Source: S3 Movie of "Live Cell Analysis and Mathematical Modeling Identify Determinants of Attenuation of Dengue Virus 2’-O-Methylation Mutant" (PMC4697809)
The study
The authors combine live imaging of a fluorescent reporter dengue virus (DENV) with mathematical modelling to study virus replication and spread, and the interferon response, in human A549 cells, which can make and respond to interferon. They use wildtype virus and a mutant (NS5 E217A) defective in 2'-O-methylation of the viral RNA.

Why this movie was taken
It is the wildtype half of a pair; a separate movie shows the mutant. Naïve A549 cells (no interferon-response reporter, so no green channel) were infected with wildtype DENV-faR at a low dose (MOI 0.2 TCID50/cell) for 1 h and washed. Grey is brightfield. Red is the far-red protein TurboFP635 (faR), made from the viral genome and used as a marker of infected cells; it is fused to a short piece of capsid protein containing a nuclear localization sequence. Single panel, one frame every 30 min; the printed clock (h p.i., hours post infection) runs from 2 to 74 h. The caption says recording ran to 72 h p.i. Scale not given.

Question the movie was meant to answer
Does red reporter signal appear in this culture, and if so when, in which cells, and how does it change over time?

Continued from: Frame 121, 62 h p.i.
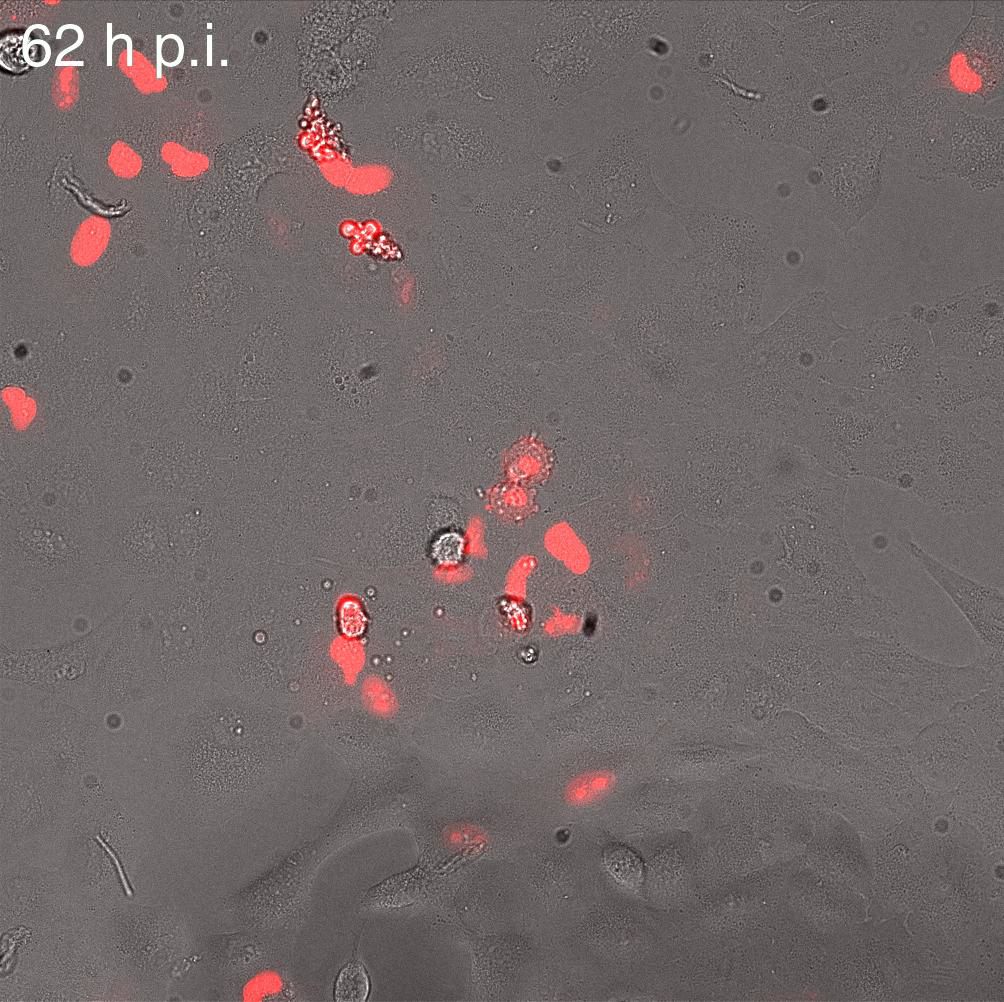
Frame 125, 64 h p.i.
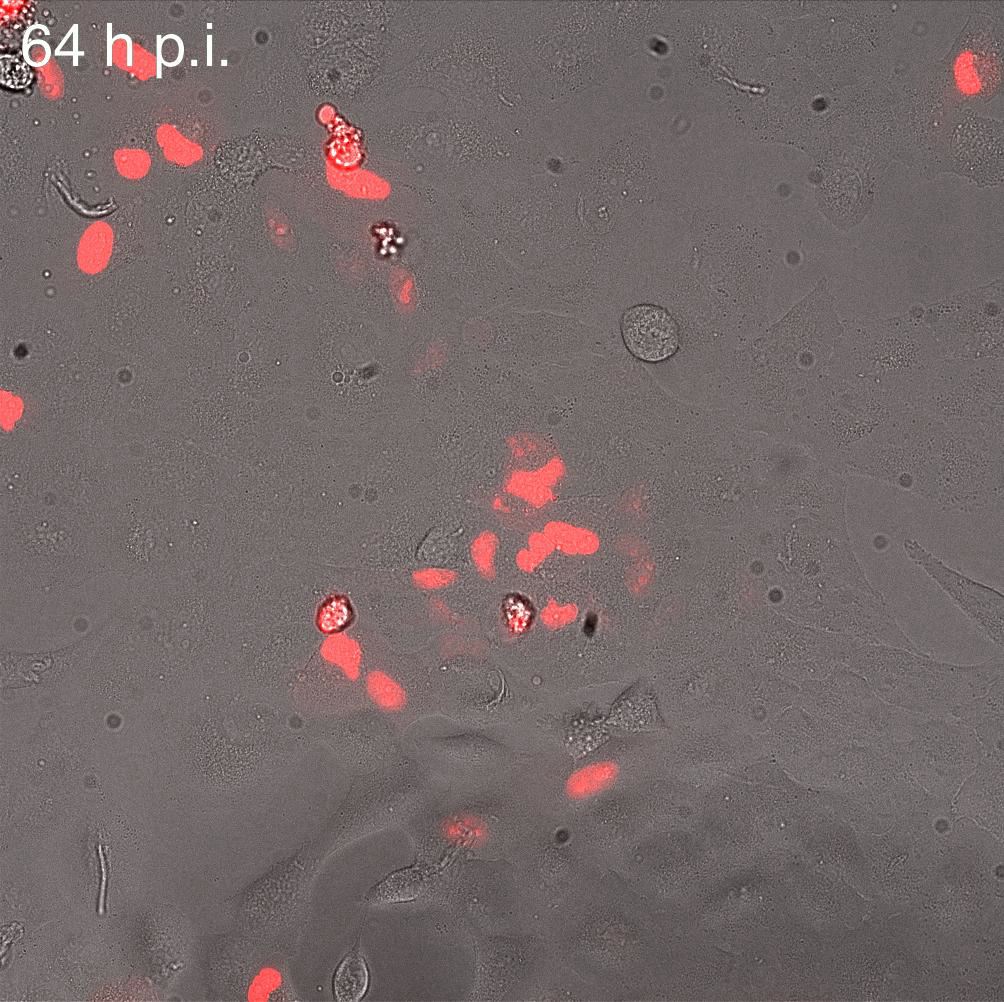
Dead dengue-infected A549 cells are now losing integrity while a new set of infections gains ground. In the upper family, the reporter-filled bodies of the lower corpse swelled, then lost TurboFP635 within about half an hour, leaving a shrunken granular remnant. Surviving neighbours stayed bright, so the membranes probably ruptured and released soluble protein, as in secondary necrosis. A granular, reporter-bearing cell at the upper-left corner may be a fifth death, though it is partly out of view.

Faint nuclei around the upper family and beside the middle family have sharpened, some with nucleolar patches, strengthening the case for second-round infection.

The dividing infected pair respread, but reporter now occupies one large, lobed mass with small satellites in an apparently shared cytoplasm. Failed cytokinesis with micronuclei is possible; overlapping daughters could look similar.

The unlabelled refractile ball I thought was dying has flattened again, so its rounding was reversible, perhaps a slow mitosis. Another unlabelled cell rounded and became an adjoining pair; one more is now round.

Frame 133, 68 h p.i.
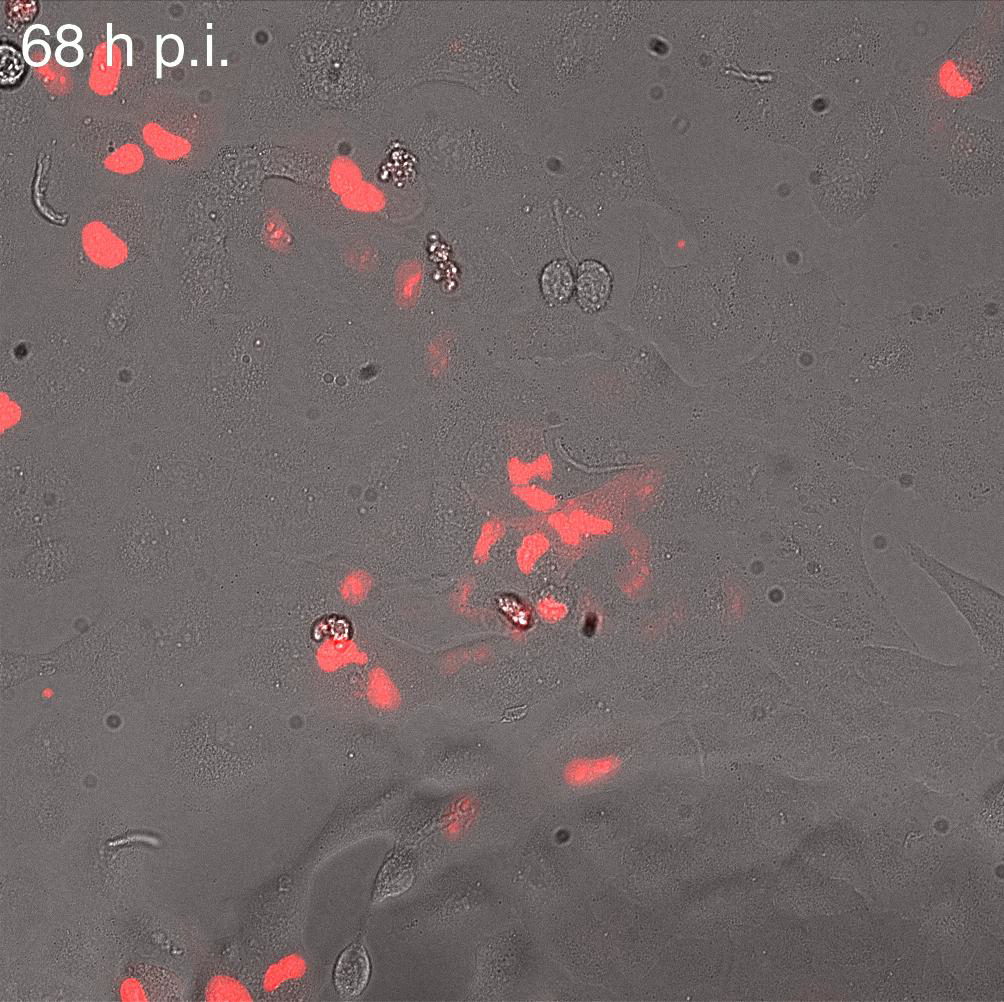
Two more dead dengue-infected A549 cells are losing their contents while younger infections mature. The upper-family corpse swelled by about 66 h, then shed nearly all its TurboFP635 by 67 h, leaving a shrunken granular remnant. The round corpse at the lower left of the middle family faded too. Their living neighbours stay bright, so membrane rupture after apoptosis is again likely.

Heavily loaded cells still reach mitosis. A right-hand middle-family cell retracted and rounded around 66 h with reporter throughout; by 67 h two reporter-bearing bodies had replaced it, one already spreading and one still round, so it probably cleaved. Its two nuclei now overlap, with residual cytoplasmic reporter, as expected before re-import is complete. Just above, the lobed mass has resolved into two separate nuclei, making the overlapping daughters I mentioned likelier than failed cytokinesis.

Faint nuclei around the upper family have strengthened, and another appears right of the middle family, supporting second-round spread. The bright cells at the bottom edge probably crawled in. Unlabelled cells still divide, with two cleavages caught.

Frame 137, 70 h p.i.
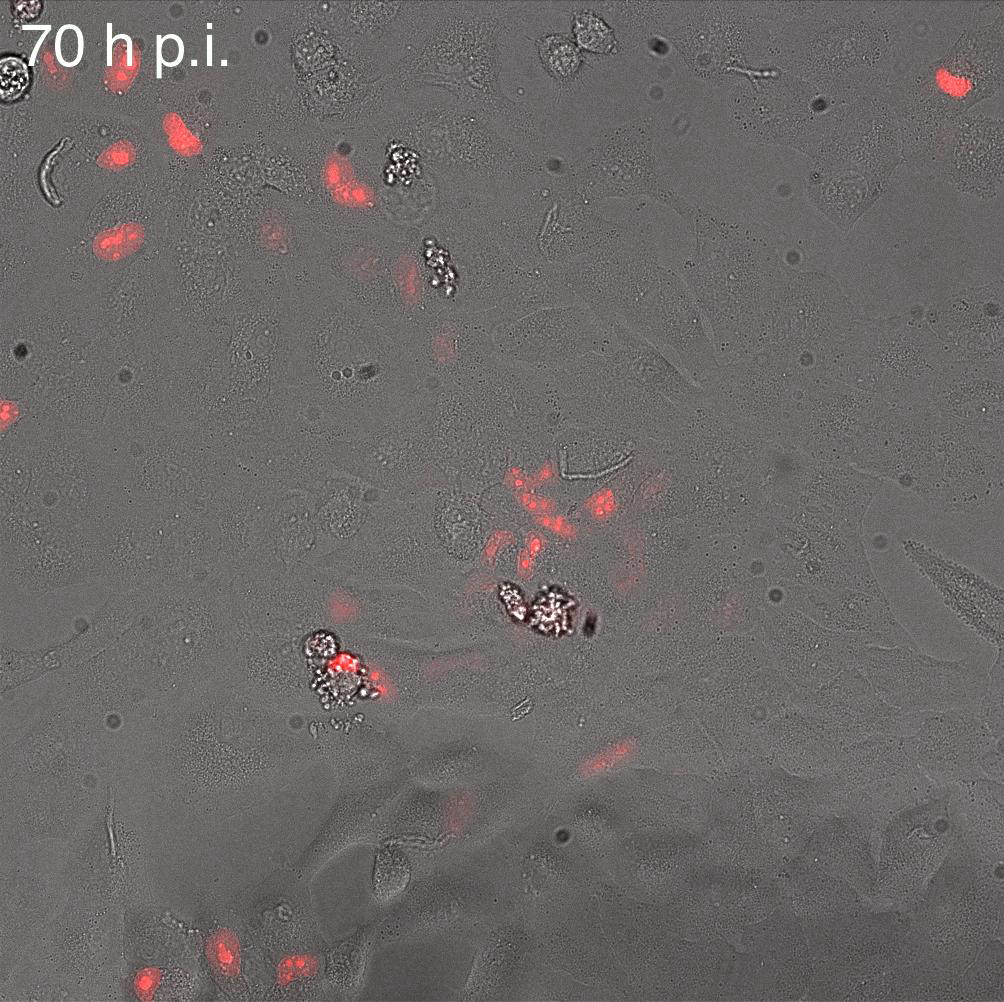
Death of dengue-infected A549 cells continues, with two more clear cases beside earlier corpses. In the middle family, the cell with the small bright nucleus next to the second corpse shed vesicles, then by 69 h had condensed into a rough, TurboFP635-rich ball. In the lower group, a cell began blebbing at about 69 h and is now granular, its remaining reporter concentrated in a condensed fragment. Its neighbour's nucleus is partly hidden by the vesicles, so its state is uncertain. Clustering would fit relatives with similar infection ages, though local death signals are possible.

The overlapping nuclei of the recently divided right-hand middle-family cell have moved apart, supporting successful division.

TurboFP635 fell in all cells over the last two frames, together with the field's tint, matching earlier acquisition dips. The new ball's fading is therefore no evidence of leakage; nucleolar patches reappear in living cells, and dim new infections cannot be judged. Unlabelled cells still divide, including a freshly cleaved pair at the top.

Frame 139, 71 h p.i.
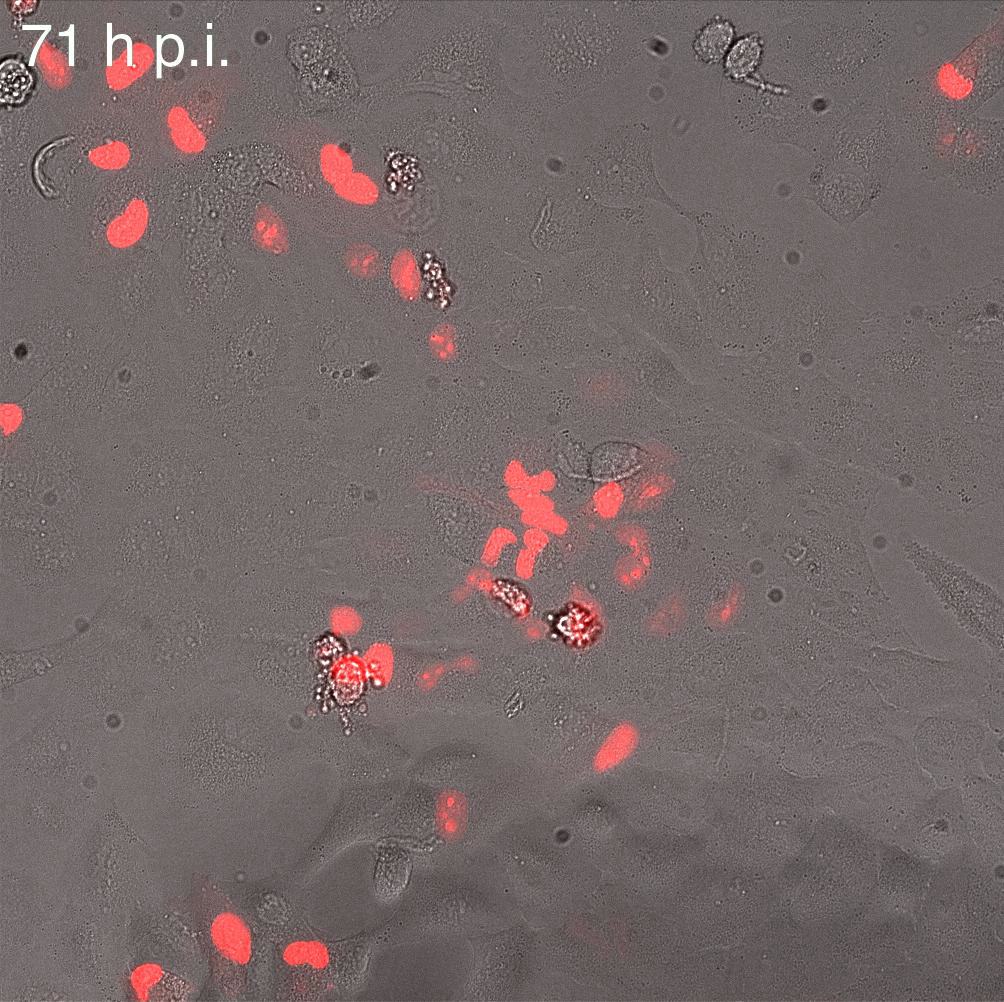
Second-round dengue infection is probably continuing, and the TurboFP635 dip at 69 to 70 h was an acquisition change, because living cells all regained signal together in the latest half-hour. Dim nuclei around the upper family, right of the middle family and toward the lower edge again show bright, probably nucleolar foci. A faint nucleus below the bright upper-right cell and a hazier signal above the middle family may be newer infections.

The recovery also clarifies the deaths. The lower-group nucleus hidden by vesicles is a smooth, intact oval, so only its granular neighbour has died, condensing into rounded, reporter-bearing bodies. The recent middle-family corpse brightened along with the living cells and still holds reporter clumps, so its contents have not fully escaped.

Unlabelled A549 cells keep dividing: near the top one pair respread while another cell rounded and cleaved within the hour. A cell above the middle family rounded and now resembles two adjoining cells, possibly daughters.

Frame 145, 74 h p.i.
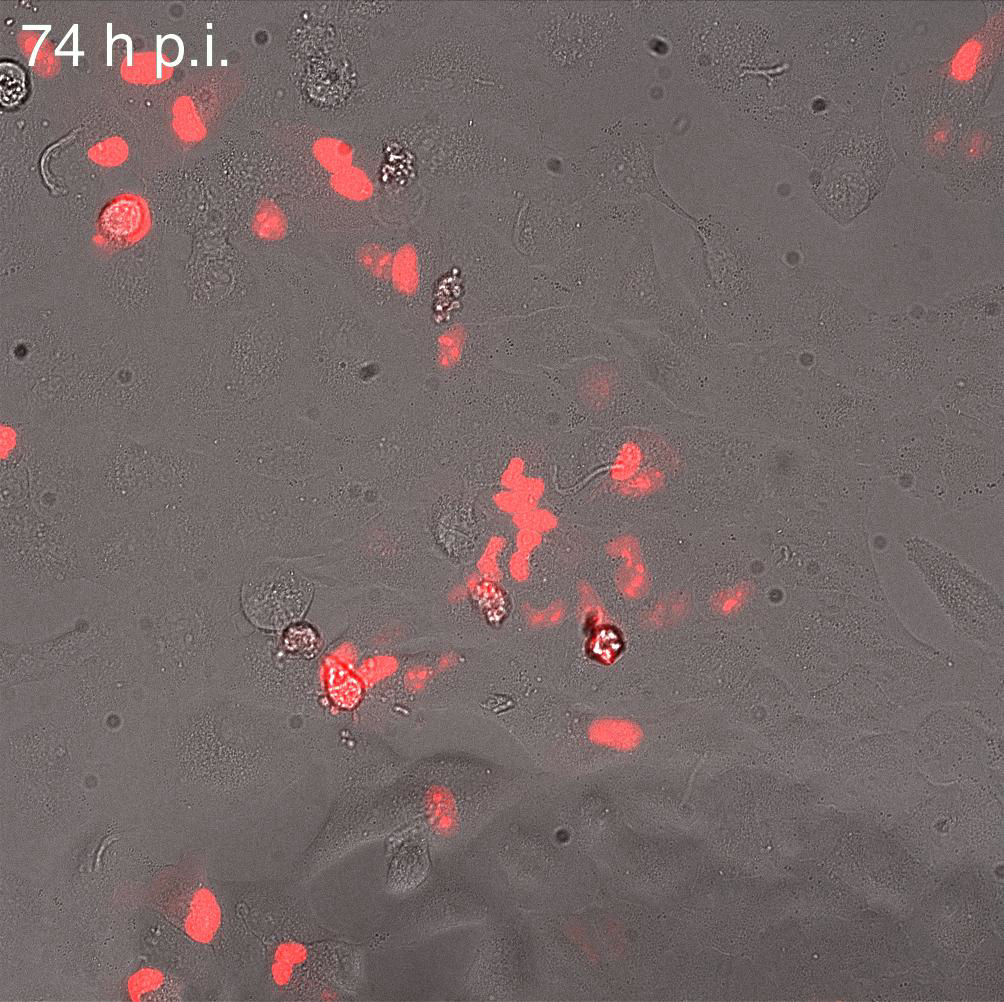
Second-round dengue spread continues to the end, while more of the older infected cells run into trouble. The hazy signal above the middle family has sharpened into a nucleus with foci, and the faint signal below the upper-right cell now looks like two nuclei, so both are probably genuine late infections.

A heavily loaded upper-left cell rounded at 72 h with TurboFP635 throughout, and half an hour later was a refractile ball beside a flatter reporter-bearing lobe. By 74 h it is a larger sphere again. One round and one spreading daughter could look like this, but about 2 h without clear separation or respreading also suits stalled mitosis or early death. The recent middle-family corpse condensed further. The lower-group corpse has swollen since 73 h, with reporter spread through it and most vesicles gone; the same swelling preceded leakage in both upper-family corpses, but here the reporter is still held.

Unlabelled A549 cells still round, one flattening within half an hour. Most cells remain negative: virus persists through translation, inheritance and slow spread, but the labels cannot show whether interferon limits it.

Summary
Dengue used A549 cells to translate and copy its genome, while infected cells kept growing, dividing and eventually dying. No TurboFP635 was detectable until about 23 h, consistent with genomes and reporter accumulating below detection. By 29 h a few nuclei were clearly positive. Between 29 and 45 h these cells divided and passed reporter to their daughters, and most positive nuclei brightened, suggesting that viral translation outpaced dilution. Brief dips shared by all cells and the field's tint recurred throughout, most obviously at 51, 55 and 69 to 70 h, and were acquisition changes.

From 52 h, some heavily loaded cells broke into membrane-bound bodies, probably by apoptosis; at least six had clearly died by 70 h. Three of these corpses later lost reporter, two after visibly swelling, probably through membrane rupture, while other infected cells still divided. From about 57 h, new dim nuclei appeared, many near established families, and some strengthened by 74 h, probably as second-round infections. Most cells remained negative and some still divided. Interferon may have protected them, but nothing in this movie reports it.

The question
Yes, reporter signal appears, and the movie answers this clearly. It is absent at 2 h and through 20 h, barely detectable at 23 to 24 h and unmistakable at 29 h. It starts in a scattered minority of flat, healthy-looking cells, mainly in nuclei. By 45 h it has brightened and increased in number, largely through division of positive cells; from about 57 to 74 h, dim nuclei join them while some bright cells die. The source of late positives is only partly resolved, because slow first-round infection, migration and inheritance compete with new spread. Display saturation limits brightness comparisons.

In the paired mutant movie, at the same dose, signal crosses the same detection threshold only at about 39 h, some 13 h later than here, and at 71 h covers about a quarter of the area. This fits slower or weaker infection without 2'-O-methylation, but it is one field each. In the study's companion movie with an IFIT1 reporter, the interferon response spreads from about 30 h almost entirely through TurboFP635-negative cells, which makes protection of negative neighbours plausible here without showing it.

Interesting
Infected cells complete mitosis, and part of the reporter follows the chromosomes (32, 37, 47 and 53 to 54 h) before returning to daughter nuclei. Division could expand infection without new virions. I am confident of division and of reporter on chromosomes; that the capsid fragment holds it there is likely, since dengue capsid binds core histones in other work (PMC3164731). Lineage tracking with a histone marker, and reporter lacking the capsid fragment, would test both.

Death strikes some loaded cells while equally bright relatives survive (52 to 74 h), often near earlier corpses. Viral load may be insufficient alone, with cell state or local signals contributing. One victim had a bent nucleus beside granular cytoplasm for about 6 h first, a possible warning. Death is clear, its cause uncertain; caspase and interferon reporters, receptor blockade and unsaturated single-cell measurements could separate these.

Late dim nuclei cluster around established families (57 to 74 h), some close to corpses. This suggests local spread, moderately surely, but a causal link to death is speculative. Adding neutralizing antibody or an entry inhibitor after the first round, and separately a caspase inhibitor while measuring virus release, would test it.

